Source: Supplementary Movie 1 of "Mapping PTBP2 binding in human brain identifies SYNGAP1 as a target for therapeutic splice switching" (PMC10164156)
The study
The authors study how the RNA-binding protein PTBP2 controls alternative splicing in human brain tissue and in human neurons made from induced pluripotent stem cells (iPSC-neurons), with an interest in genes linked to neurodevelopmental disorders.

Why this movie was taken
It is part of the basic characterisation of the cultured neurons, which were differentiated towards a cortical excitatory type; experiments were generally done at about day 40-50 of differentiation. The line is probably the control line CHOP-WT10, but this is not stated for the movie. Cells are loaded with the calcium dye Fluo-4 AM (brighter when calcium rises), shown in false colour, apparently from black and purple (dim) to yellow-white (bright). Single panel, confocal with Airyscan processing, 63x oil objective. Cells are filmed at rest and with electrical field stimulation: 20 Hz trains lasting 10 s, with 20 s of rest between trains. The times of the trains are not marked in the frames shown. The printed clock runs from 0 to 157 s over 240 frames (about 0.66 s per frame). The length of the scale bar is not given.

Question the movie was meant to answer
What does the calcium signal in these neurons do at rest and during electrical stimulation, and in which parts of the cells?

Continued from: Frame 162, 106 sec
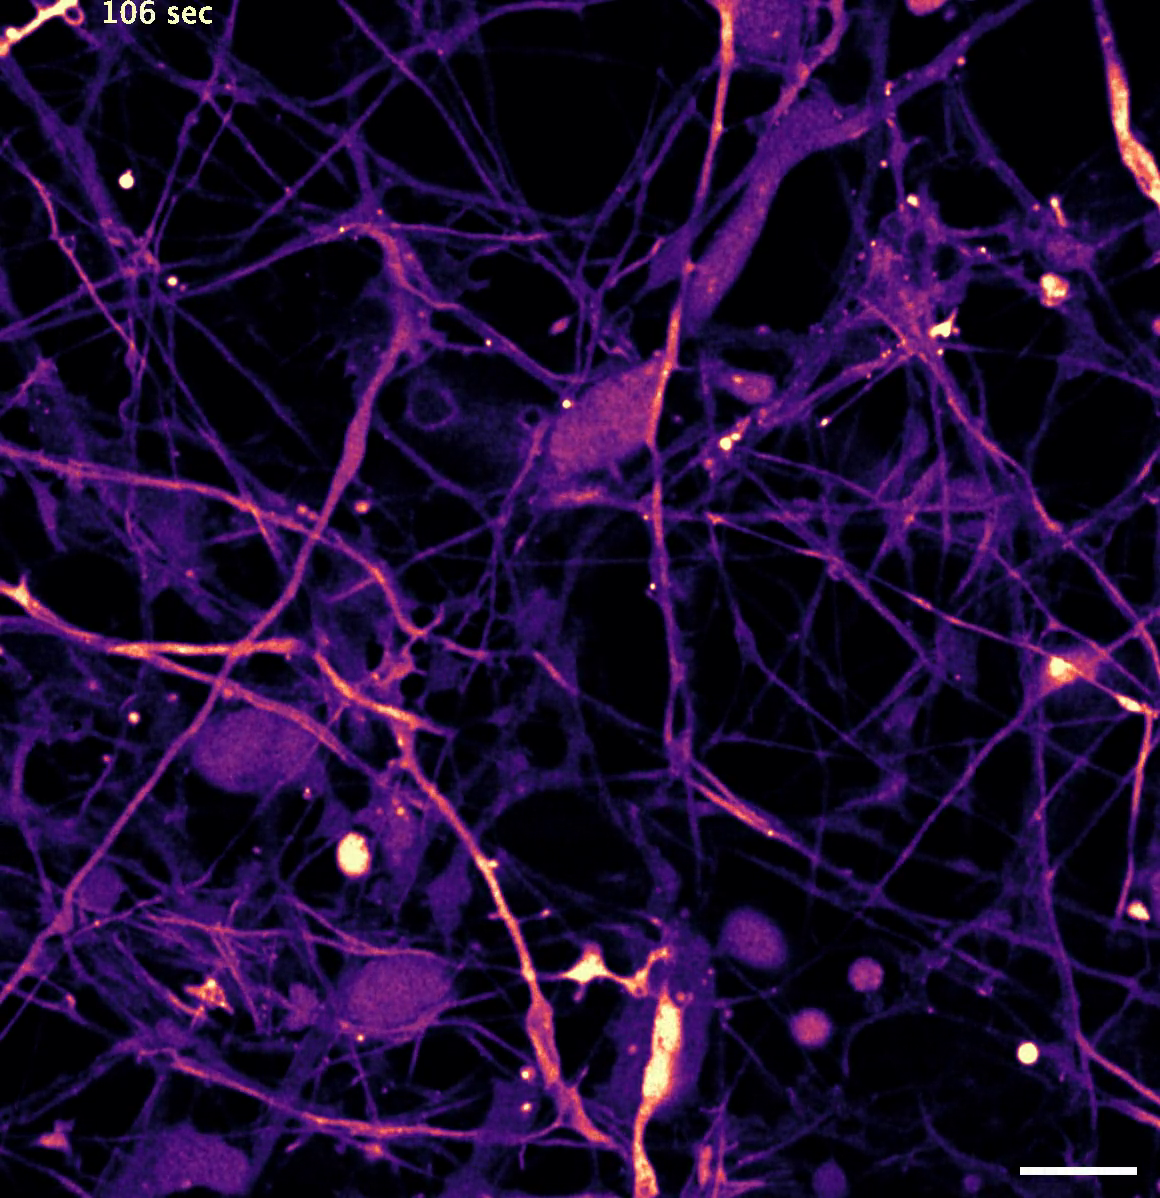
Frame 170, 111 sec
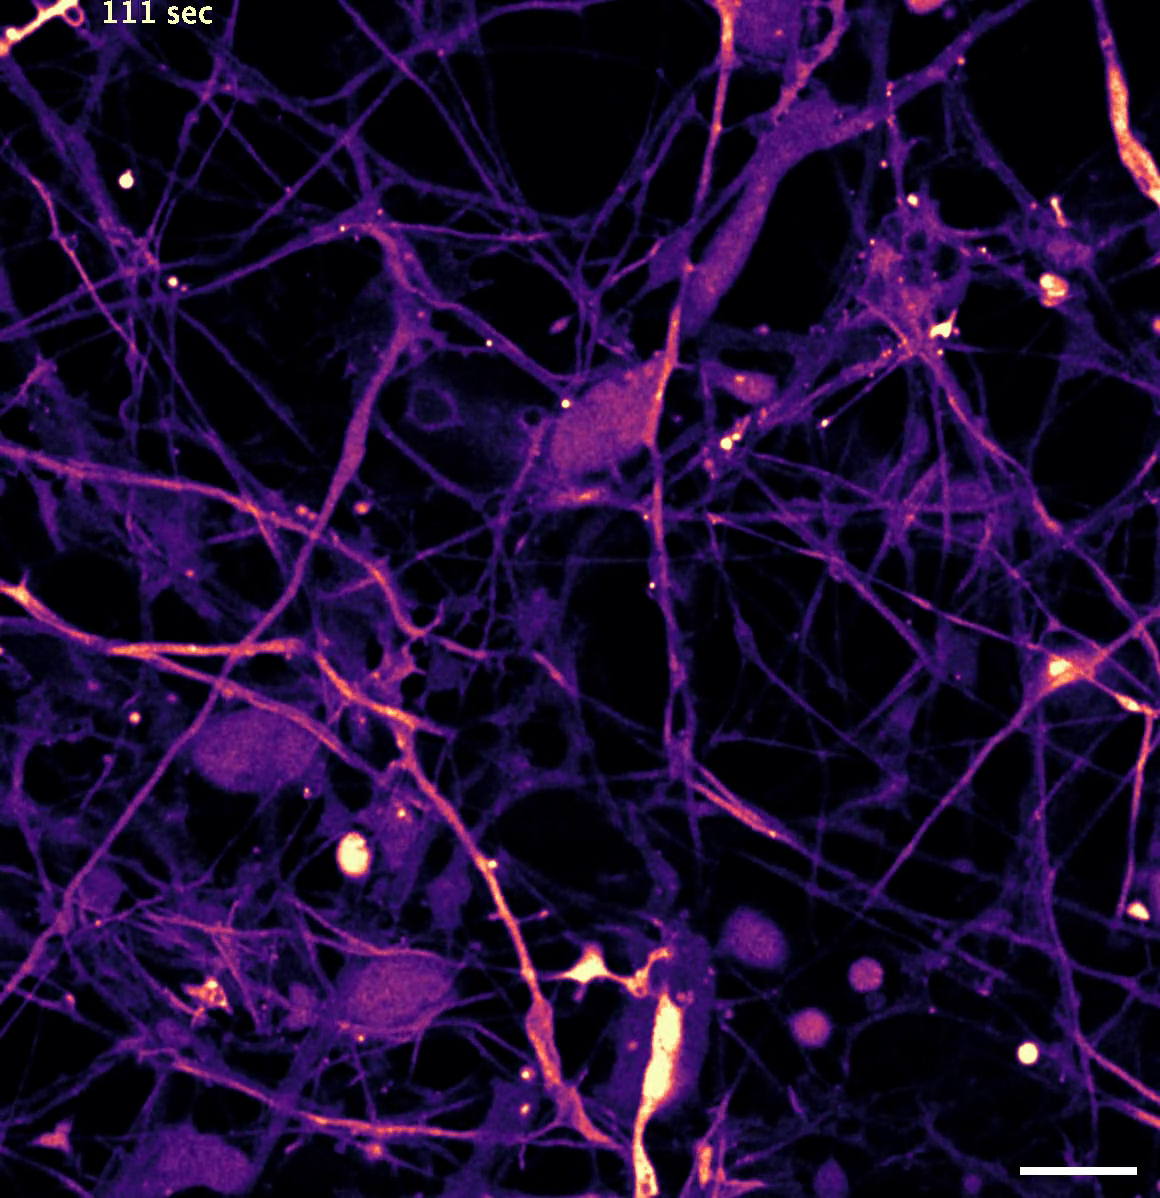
The network spends most of this interval recovering from the last train. The thick lower neurite, its upper branches and the angular body keep losing Fluo-4 signal until about 110 s without reaching a plateau, though they retain much of their load. The large somata stay flat.

At 111 s the decline turns around: the bright small cell's long process jumps up, and the angular body, the thick lower neurite and the short process at the lower edge rise with it. One step is little evidence, but this set turned upward together near 86 s, and the gap of about 24 s matches the earlier spacing. A new train has probably just begun, adding calcium before the last load is cleared.

The local event outlasts this recovery. The elongated compartment fills more completely and, with the process leaving it, stays near display saturation about 16 s after the neurites began to fade. That persistence still fits sustained store release, perhaps prolonged by store-operated entry, but saturation hides whether calcium has peaked.

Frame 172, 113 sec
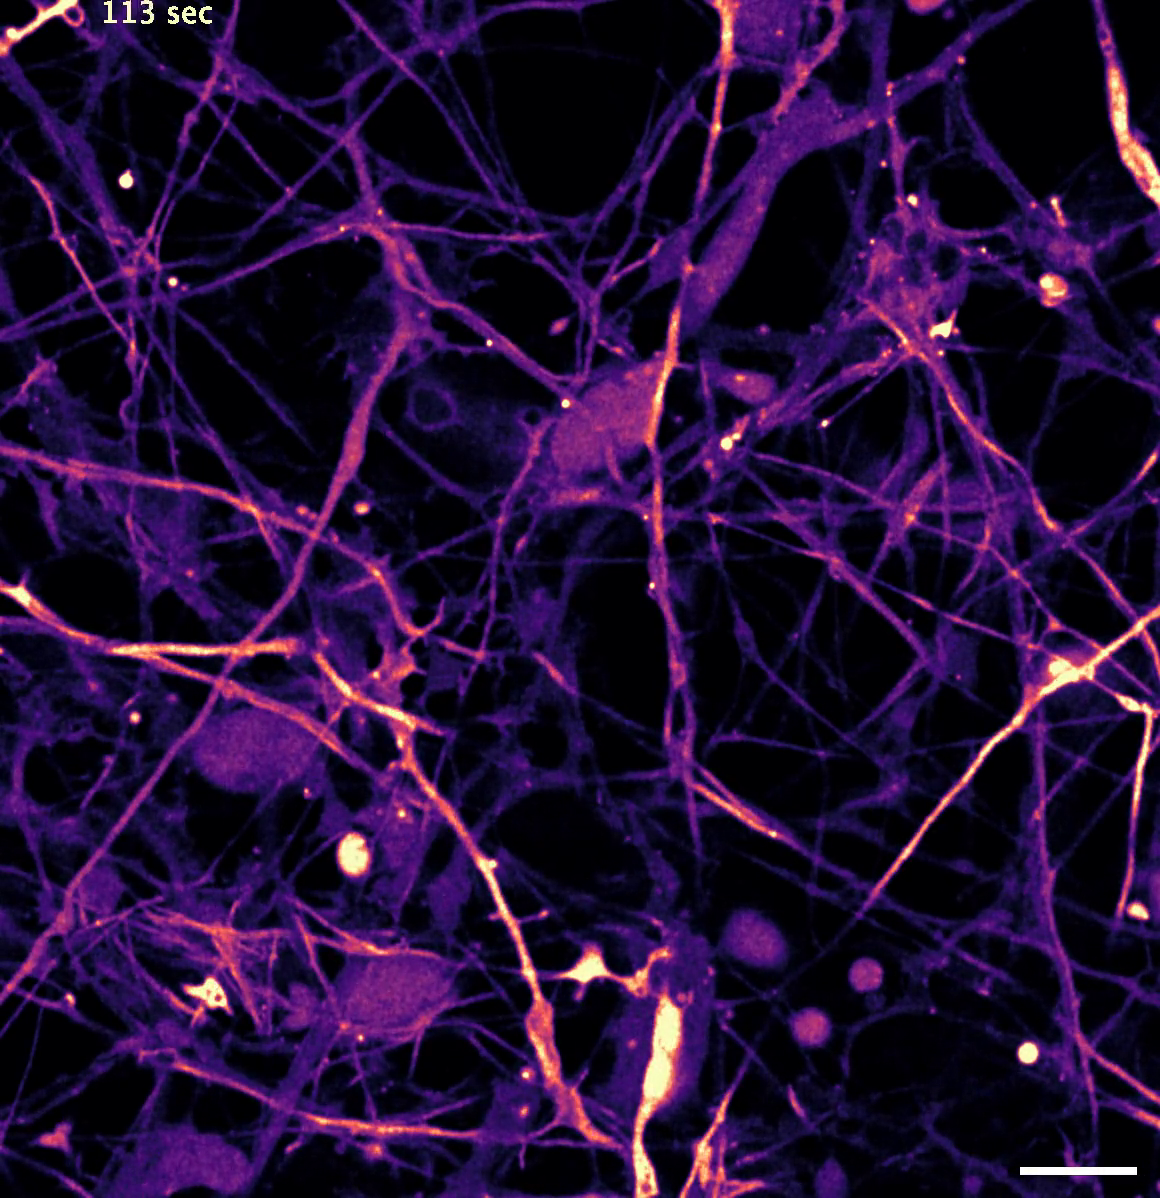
The neurites are in another shared response, very probably to a train that began near 111 s. The small cell's processes on both sides gain Fluo-4 signal stepwise at 112 and 113 s, the long one most strongly, as repeated spikes would add calcium faster than it is removed. The thick lower neurite, the process descending from the upper-right cluster, the lower-left mesh and a short process at the lower edge rise with them. Some fine neurites also sharpen, so focus may add a little, but much the same set has now responded four times, the first time weakly. This climb is the steepest yet, as expected if calcium left from earlier trains fills buffers, or if more spikes now succeed.

Onsets near 39, 63, 86 and 111 s recur every 23-24 s, which suggests external pacing, although the stated cycle is 30 s; the clock or protocol may differ from the description.

The large somata again stay nearly flat, so calcium entry remains concentrated in processes. The elongated compartment stays saturated, so any added entry there would be hidden.

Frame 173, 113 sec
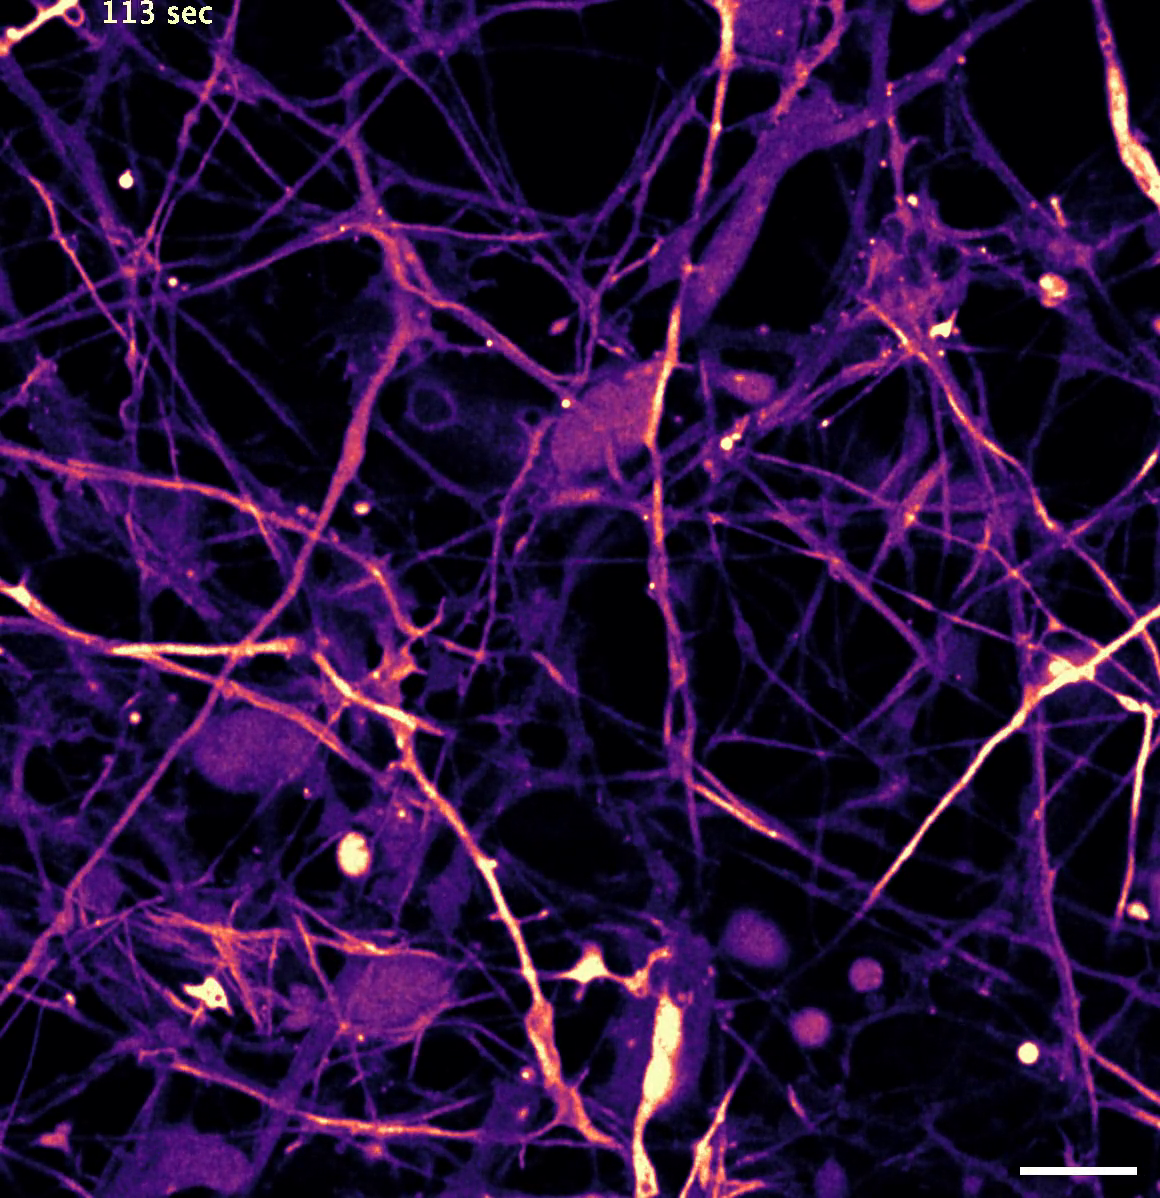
The stimulated neurites are still filling with calcium: over this single step of less than a second, Fluo-4 rises by about another 10% on average, clearly in the small cell's long process, the thick lower neurite and its swelling, and the lower-left mesh. If a 20 Hz train is running, about 13 pulses fall within this step, so entry from them together still exceeds removal. The gain is somewhat smaller than in the step before. Pumps and exchangers may be speeding up as calcium rises, though the brightest parts, such as the angular body, are also reaching the top of the display scale and can show little more.

The large somata remain nearly flat, and the elongated compartment with its triangular neighbour stays near saturation, which tells us only that its calcium has not fallen far. If this response began near 111 s, the neurites should stay bright and start to fade near 121 s; an earlier fade would weaken the case for a full 10 s train.

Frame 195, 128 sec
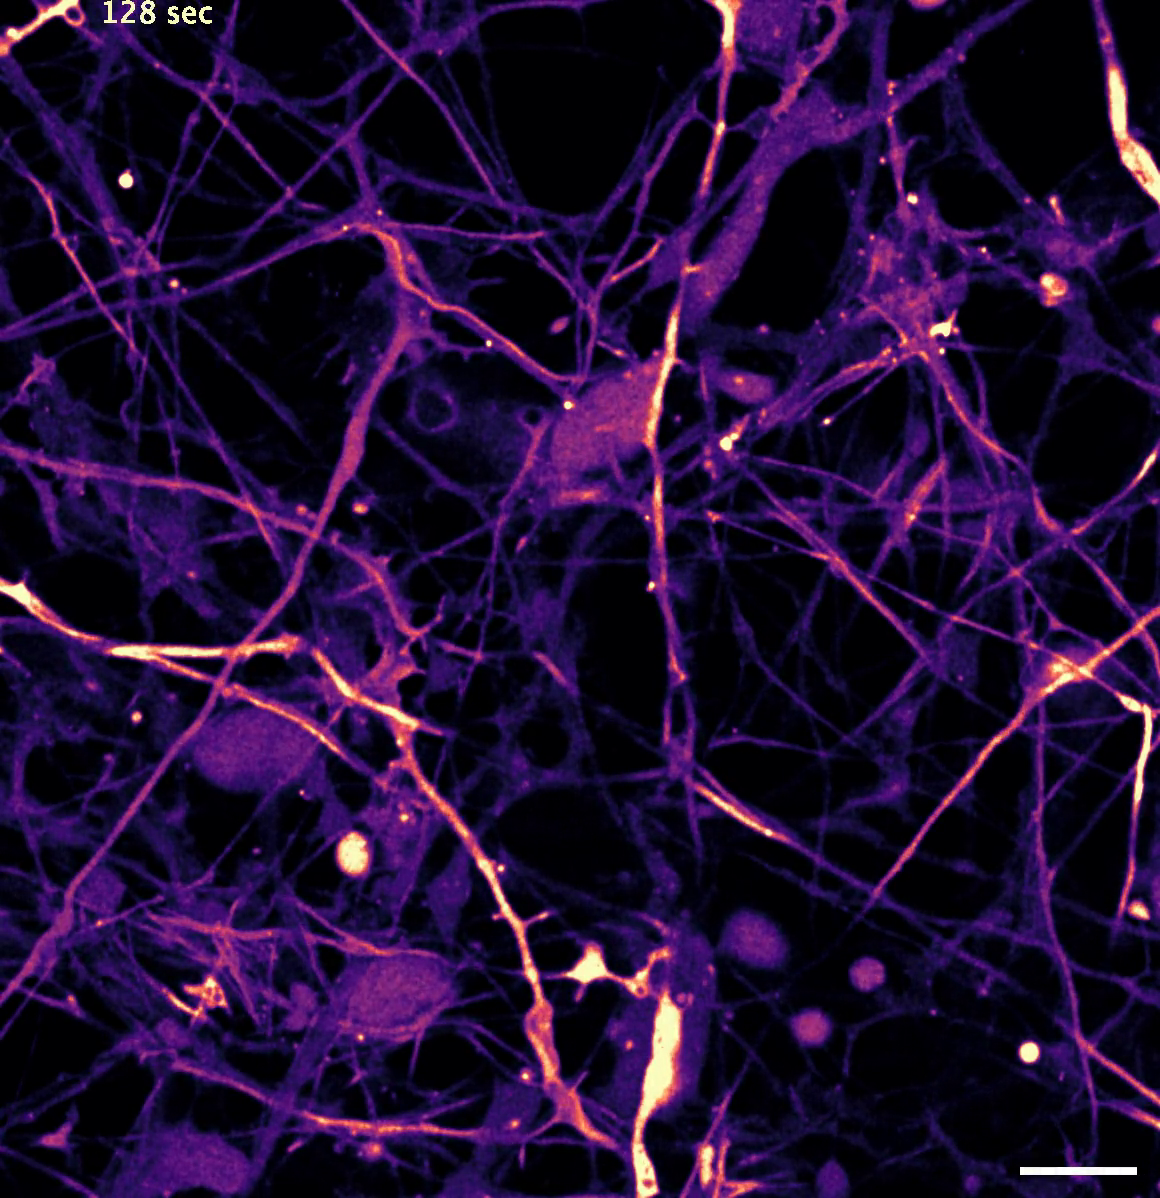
The response that began near 111 s has run its course: the neurites add calcium until about 116-117 s, stay near that level to 120 s as removal balances entry, then lose it faster from about 121 s. The thick lower neurite, both sides of the bright small cell and the process descending from the upper-right cluster share this order, though the descending process peaks earliest, and the fade matches the predicted end near 121 s, supporting a 10 s train. The thick neurite again retains much of its signal at 128 s, whereas the descending process falls further. The large somata stay nearly flat throughout.

The angular body in the lower-left mesh also stays bright to about 120 s and then dims, repeating its behaviour in the earlier responses.

The elongated compartment and its triangular neighbour remain near saturation about 30 s after they lit up, unlike the other triangular body, whose flare near 50 s was half gone within about 10 s. Sustained calcium entry or impaired removal seems likely. A 24 s rhythm predicts the next onset near 135 s.

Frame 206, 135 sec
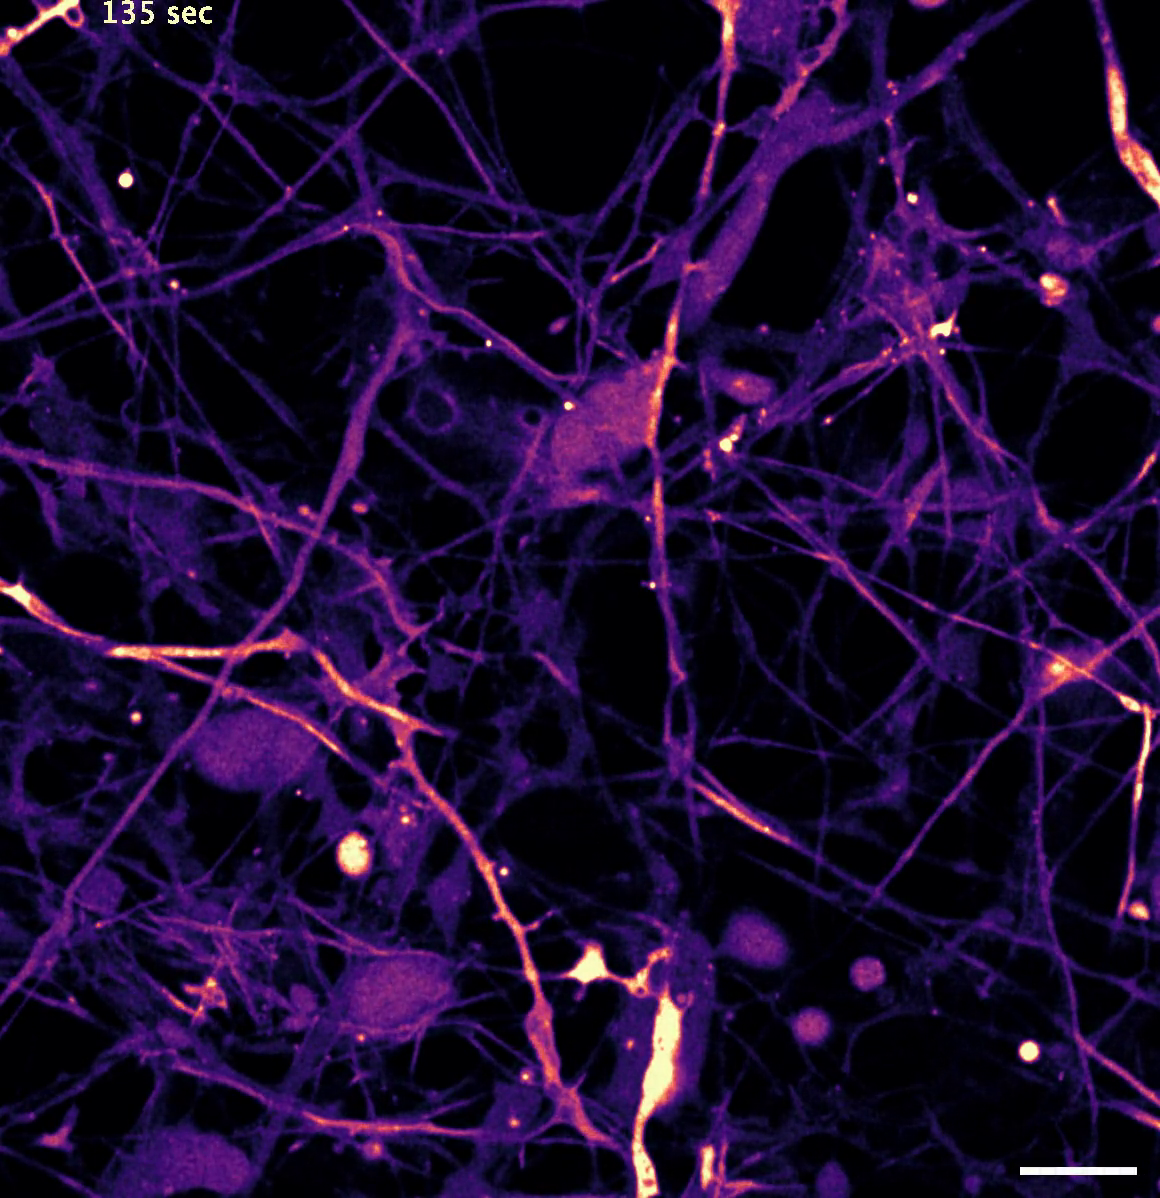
The stimulated neurites are still clearing calcium after the last train. Fluo-4 falls gradually, with no abrupt step, in the upper branches and swelling of the thick lower neurite, the angular body in the mesh, the neurite along the central soma and both sides of the bright small cell. Pumps and exchangers are probably outpacing entry, with some calcium also taken into stores. The bright small cell's long process has lost half its rise within about 9 s, while the thick neurite needs roughly 20 s, so clearance differs between processes. The large somata lose less than about 5%, so bleaching is unlikely to explain most of the decline; the unsaturated round bodies dim by about 10%, so focus drift may add a little.

The elongated compartment and its triangular neighbour stay near saturation, about 37 s after lighting up. Their calcium handling therefore remains uncoupled from the neurites' recovery, whether through continued entry or failed removal.

No shared rise has begun, so the onset predicted near 135 s is not yet visible.

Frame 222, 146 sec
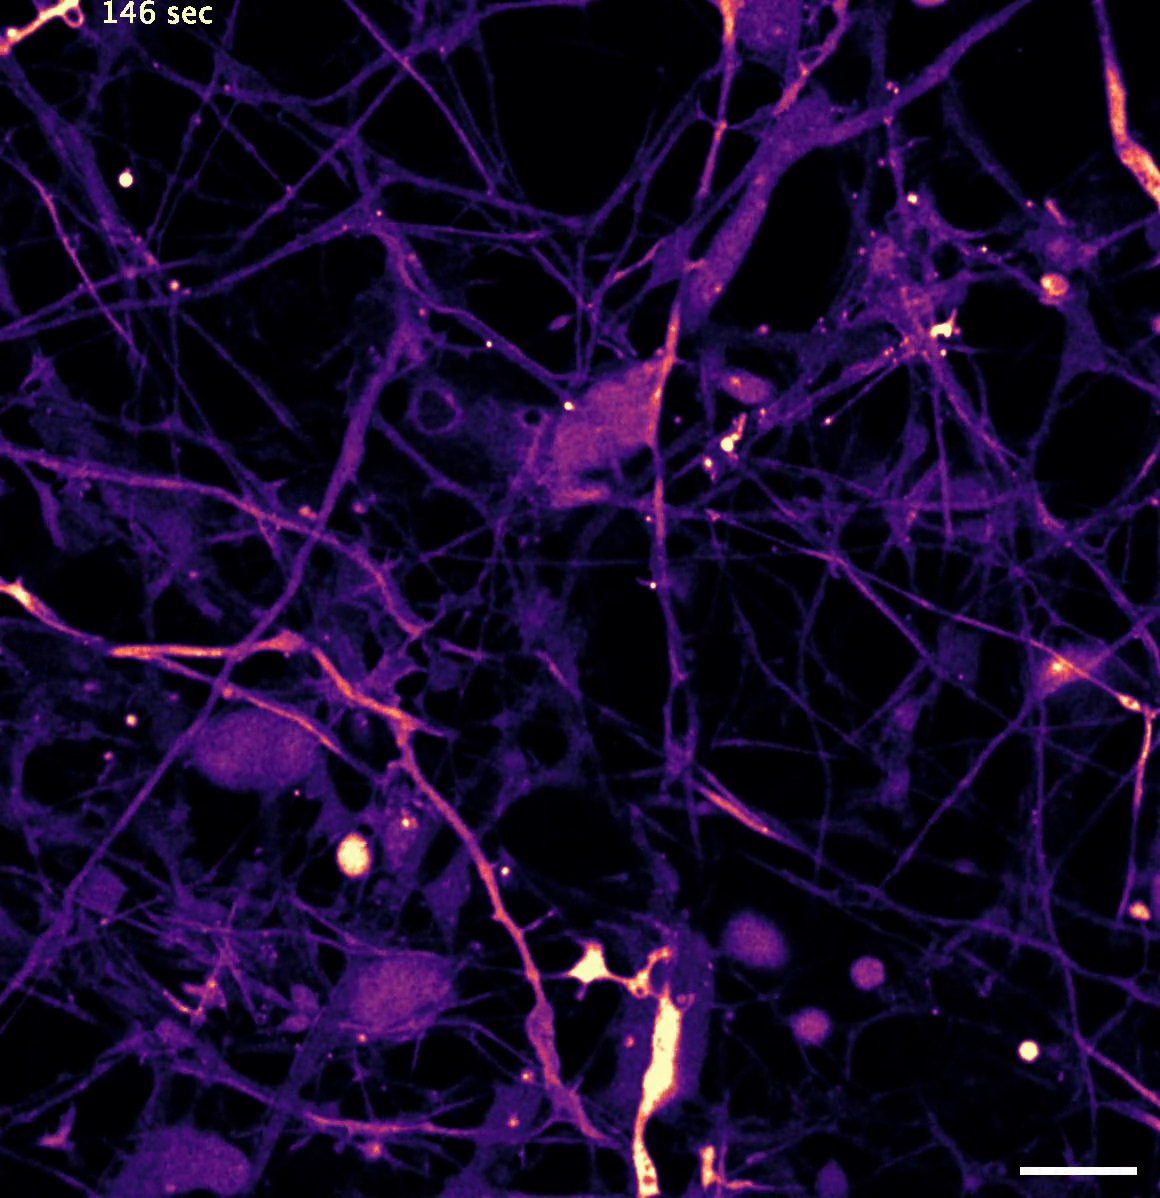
The stimulated neurites keep clearing calcium, and no further shared response begins. Fluo-4 falls gradually and without a step in the thick lower neurite and its branches, the angular body in the mesh, the process descending from the upper-right cluster, and the bright small cell with its long process. By 146 s, 35 s have passed since the last onset, longer than both the earlier 23-24 s spacing and the stated 30 s cycle. My prediction of an onset near 135 s was therefore wrong. Most likely stimulation stopped after the fourth response. Lost excitability is possible, but less likely to silence so many processes at once.

The long decline suggests that pumps and exchangers are still removing a residual load, perhaps slowed by calcium leaking back from mitochondria. The large somata stay within about 5%, so bleaching is a poor explanation, although the unsaturated round bodies dim by 10-15% and some fine neurites may also be leaving focus.

The elongated compartment and its triangular neighbour remain near saturation almost 50 s after lighting up. Their high calcium evidently does not need further trains to sustain it.

